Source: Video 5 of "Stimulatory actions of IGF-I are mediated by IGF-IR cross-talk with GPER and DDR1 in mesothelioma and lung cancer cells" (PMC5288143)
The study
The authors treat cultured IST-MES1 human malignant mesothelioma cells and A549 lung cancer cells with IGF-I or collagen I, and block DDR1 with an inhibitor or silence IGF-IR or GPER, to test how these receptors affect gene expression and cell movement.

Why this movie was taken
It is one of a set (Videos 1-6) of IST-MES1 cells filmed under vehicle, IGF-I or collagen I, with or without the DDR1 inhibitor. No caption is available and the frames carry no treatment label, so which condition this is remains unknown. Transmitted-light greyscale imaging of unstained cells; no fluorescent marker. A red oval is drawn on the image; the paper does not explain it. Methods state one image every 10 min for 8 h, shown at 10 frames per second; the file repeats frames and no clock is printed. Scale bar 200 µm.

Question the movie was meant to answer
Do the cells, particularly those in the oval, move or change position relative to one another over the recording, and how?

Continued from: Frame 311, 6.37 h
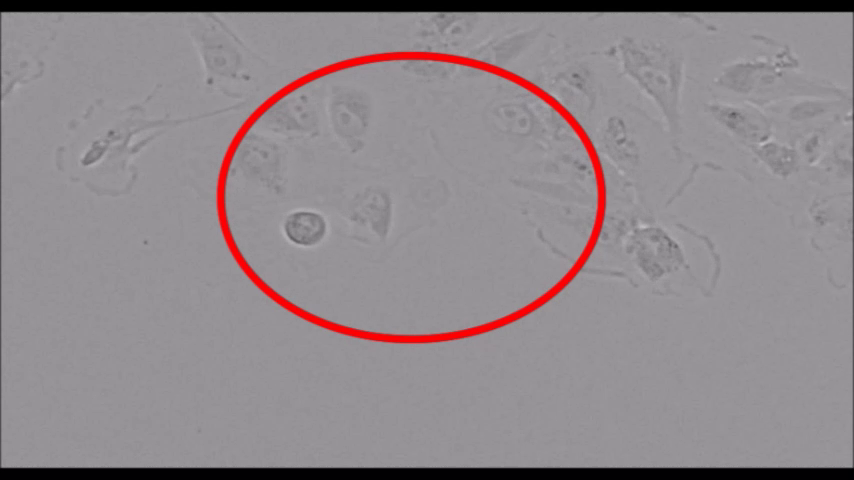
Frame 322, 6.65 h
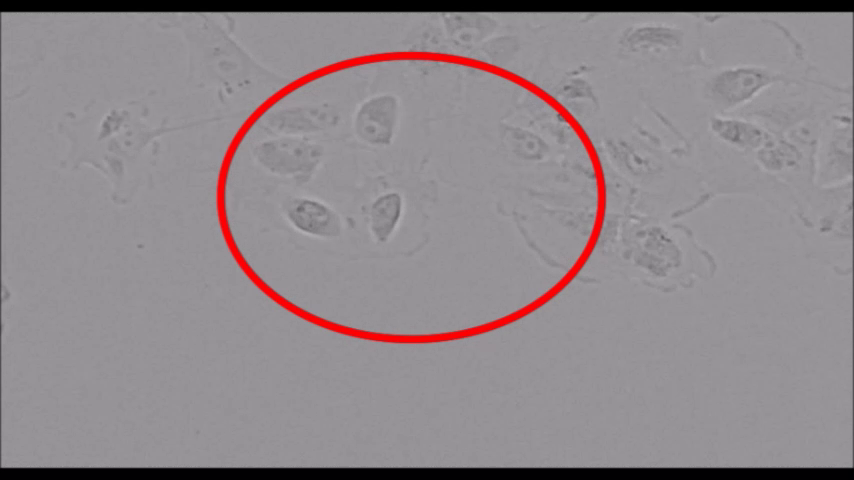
The former lone cell is re-spreading rather than dividing. Its round, bright-rimmed body soon becomes lens-shaped, then ends as a flatter, elongated oval with internal detail and no cleavage or daughter cell. This argues against mitotic rounding and, with no blebbing or fragmentation, against early death; transient loss of adhesion with cortical contraction fits better.

Next to it, the gap cell's side shows a broad, curved lamella toward the right-hand group again, and the cell then draws its body into a narrow spindle behind it.

The left group's three upper bodies shift modestly gapward while nearby debris stays almost still, so this is real migration. The right-hand nuclei advance little, and the gap narrows but stays open.

Behind the right-hand group, the forked cell loses its long tail early and pulls up into a compact oval, probably by rear release under actomyosin tension. The dense mass below flattens, then contracts again within its persistent rim.

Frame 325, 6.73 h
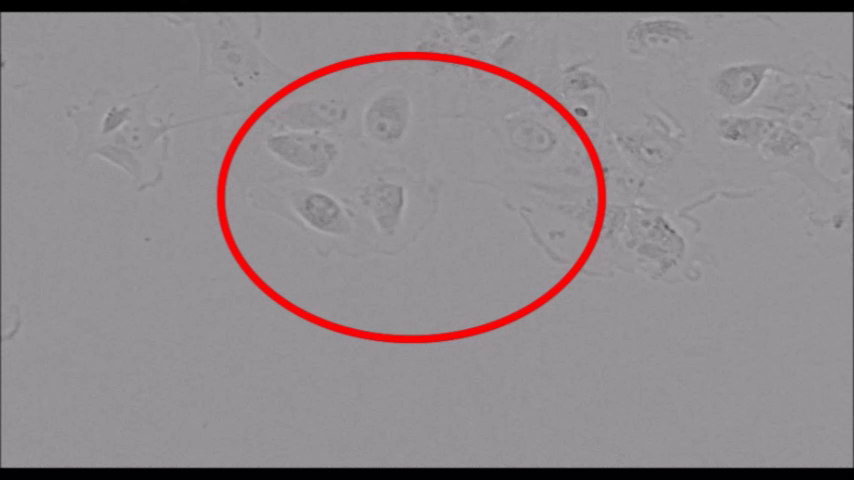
The former lone cell continues to re-anchor, now sending thin membrane out on the side facing away from the gap. Its flattened body, with a distinct nucleus, gains a faint tapering lamella behind it, which supports recovery from transient rounding. Beside it, the gap cell's narrow spindle loses its bright rim and relaxes into a broad, granular triangle inside its still-spread lamella, probably as cortical contraction eases over anchored edges. The lamella's lower margin becomes wavier and runs below both cells, though overlap makes its ownership uncertain.

After discounting a whole-field shift, shared by the debris, nuclei on both sides move little, so the gap stays open. The right-hand group's smooth arc becomes ragged. Behind it, the dense mass draws in much of its outer rim, leaving a wavy process, which suggests the adhesions that had held the rim are yielding. Left of the oval, the spread cell sharpens its lower processes.

These changes share one image step, so their order and speed are unknown.

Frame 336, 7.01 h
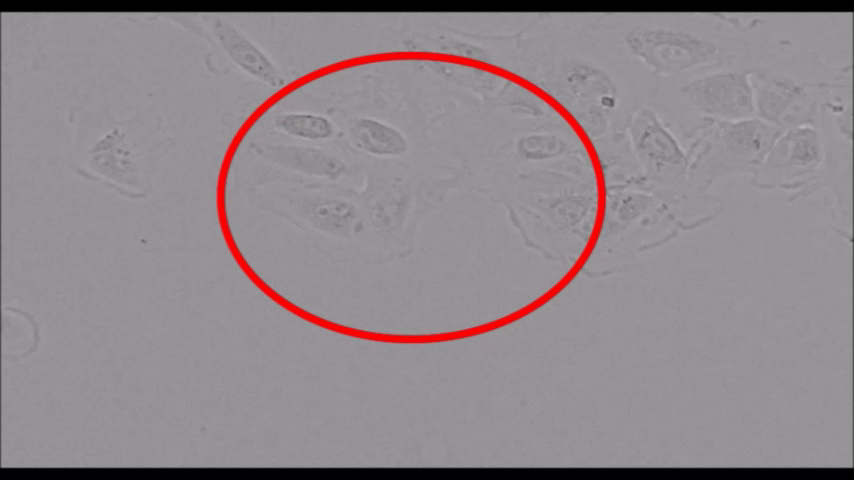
The mesothelioma cells are flattening and spreading thin membrane into the gap while their nuclei stay apart. The gap cell fades to a faint, granular body behind a lamella whose edge turns ragged toward the right-hand group, and a thin, ruffled sheet now extends from the side of the left group's upper cells. Actin-driven protrusion probably outpaces body movement here; whether the two sides touch is unresolved, and the lower gap remains open. The former lone cell flattens further, supporting recovery, while the left group's upper bodies elongate.

Behind the right-hand group, the dense mass gradually opens into separate nucleated bodies as its wavy process straightens, turns beaded, then gives way to a broader lamella. Its compaction was therefore reversible. Above it, one cell sharpens into a taut spindle, and the chain cells lose their bright border as they flatten into close contact, probably as tension eases. Left of the oval, the spread cell first loses its long thread, then its pointed processes, while the cell above becomes a distinct spindle.

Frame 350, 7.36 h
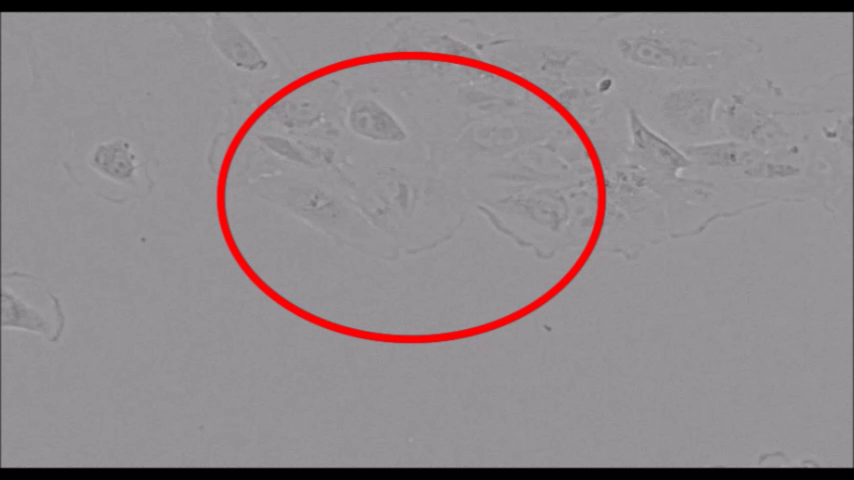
The mesothelioma cells are now pushing thin membrane into shared fronts, and the two groups' leading edges come close together inside the oval. The gap cell stays flat and granular while a wavy membrane edge forms ahead of it and reaches almost to the right-hand group. A small, dense body rests at the cell's gap-facing side in two successive images and is then gone; it is much smaller than the cell, so it is probably a vesicle, folded ruffle or floating fragment. The lowest right-hand nucleus shifts modestly gapward while debris left of the oval stays still, so some real body movement joins the protrusion. Contact remains unproven.

Behind that group, broken lamella edges become one nearly continuous front, probably by actin-driven spreading of overlapping cells. Above it, the spindle becomes a triangle with a taut, concave edge, while a chain cell flattens into a strip. The chain's bright borders straighten and only later partly fade, so I called their loss too early.

Left of the oval, the spread cell rounds up within a thin rim. Farther out, another cell's nucleated body follows its broad lamella into view, consistent with front-led crawling.

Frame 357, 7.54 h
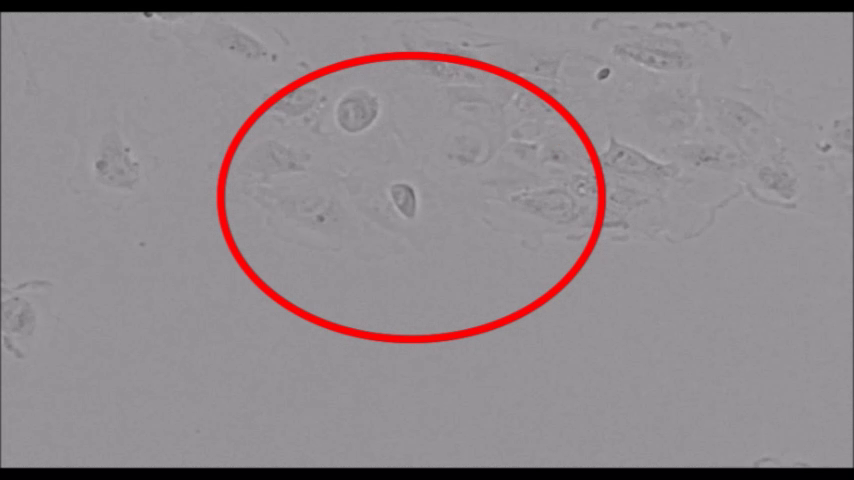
The mesothelioma cells in the oval have shifted from spreading to contraction, and the leading edges that nearly met are separating again. The gap cell's wavy front fades first. Then, in the last image step, its flat, granular body draws into a small, bright-rimmed lens, as it did earlier, probably by cortical actomyosin contraction as adhesions weaken. The teardrop cell at the top of the left group also loses its gap-facing point and becomes round with a halo. Its nucleus is still visible, so early mitotic rounding is possible but unproven. The former lone cell stays flat, and the spindle above it broadens, so rounding is local. The lowest right-hand cell loses its sharp front while its nucleus barely advances, so the recent approach did not close the gap.

Behind that group, the triangular cell shortens its upper horn and loses its taut, concave edge, while an outer chain cell gathers into a distinct body above a thin fringe. Far left, the broad-fronted cell withdraws its lamella, so its crawling was not sustained.

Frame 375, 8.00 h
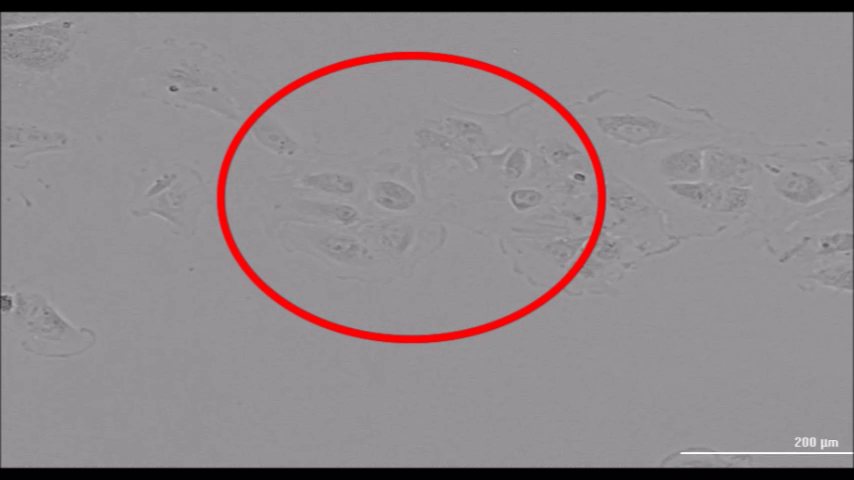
The mesothelioma cells in the oval are recovering from their local contraction. The gap cell loses its bright rim, lengthens and flattens into a nucleated oval beside the left group, and the rounded teardrop cell also flattens without dividing, which weakens the mitotic reading. Renewed adhesion with easing cortical tension probably explains both. A gap-facing right-hand cell briefly compacts, then flattens too.

Behind it, the triangular cell draws out into a long spindle, and bright vesicles become prominent in cells above, perhaps vacuoles or stress-related. Left of the oval, a granular cell polarizes into a spindle. The far-left cell rebuilds its broad lamella, so its earlier withdrawal was a pause.

The very last image is not the end state: its cells match the arrangement at about 6.9 to 7.0 h, shown at lower magnification, so it is out of sequence. The true latest view, at 7.92 h, shows the upper part of the gap occupied by nearly contiguous cells and about 70 µm between the gap cell's nucleus and the nearest right-hand nucleus, with bare substrate below. Under IGF-I the two sides have therefore drawn together by halting, reversible steps; this movie alone cannot say which receptor is responsible.

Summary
The title card identifies this as the IGF-I condition. Mesothelioma cells generally crawl by pushing out actin-rich lamellipodia, gripping the substrate and contracting the rear with actomyosin. Here those steps are often uncoupled, yet the cells do travel. By 0.59 h, ragged edges gave way to broad, thin lamellae. From 1.32 to 3.7 h, groups loosened, bodies contracted into spindles, and strands between cells thinned and broke, while the lone cell below the oval crept upward behind a crescent front. Between 4.1 and 4.8 h, outer right-hand cells pulled apart and fanned out again, and the lone cell moved quickly to the left group. From 4.8 to 5.8 h, the upper trio crossed much of the gap toward the right-hand group. From 5.8 to 7.9 h, several cells compacted or rounded, then flattened without dividing.

The last image is out of sequence: it shows the arrangement of about 6.9 to 7.0 h at lower magnification, so the true end state is the view at 7.92 h.

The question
Largely answered for movement. After drift correction, the lone cell travels about 100 µm by 4.82 h: roughly 70 µm gradually, then close to 40 µm in the last 0.3 h. The nearest nuclei of the upper trio and right-hand group close from about 165 µm (0.59 h) to 125 (3.69 h), 75 (5.45 h) and 55 µm (5.81 h), a change field drift cannot explain. By 7.92 h the upper gap holds nearly contiguous cells, while bare substrate remains below.

The paper's sibling movies give partial controls. Between images five apart, the cell pattern is kept least here and with collagen I (correlation about 0.3), more with vehicle or IGF-I plus DDR1 inhibitor (0.65 to 0.7), and most with vehicle or collagen I plus inhibitor (0.8 to 0.85). This fits IGF-I speeding movement in a DDR1-dependent way, as reported for breast cancer cell migration [PMC4599258]. It is one field per condition, with different cell density and magnification and unknown intervals. The movie holds 88 images, which at one per 10 min would span about 14.5 h, so rates based on 8 h may be nearly twofold too high.

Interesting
1. Rounding without division. The former lone cell rounded at 6.37 h and re-spread by 6.73 h; the gap cell compacted and relaxed repeatedly. This could reflect cycles of adhesion loss and cortical tension. I am fairly sure of the shape changes, unsure of the cause. Test: paxillin and myosin reporters with a DNA dye, plus ROCK inhibition.

2. Separate cells drawing together. The lone cell joined the left group and the upper trio approached the right-hand one. Secreted factors, matrix tracks or chance could explain this. The approach is measured; attraction is a guess from one field. Test: track many isolated cells with and without IGF-IR or DDR1 blockade, and with conditioned medium.

3. Strands that thin and break (1.96–2.52, 3.69, 4.08 h). They are probably retraction fibres or stretched junctions; tunnelling nanotubes, reported in mesothelioma cultures [PMC3302868], are possible but less likely. Confidence is low without labels. Test: membrane and actin dyes, cadherin staining, confocal imaging to see whether strands touch the substrate, and cargo-transfer assays.

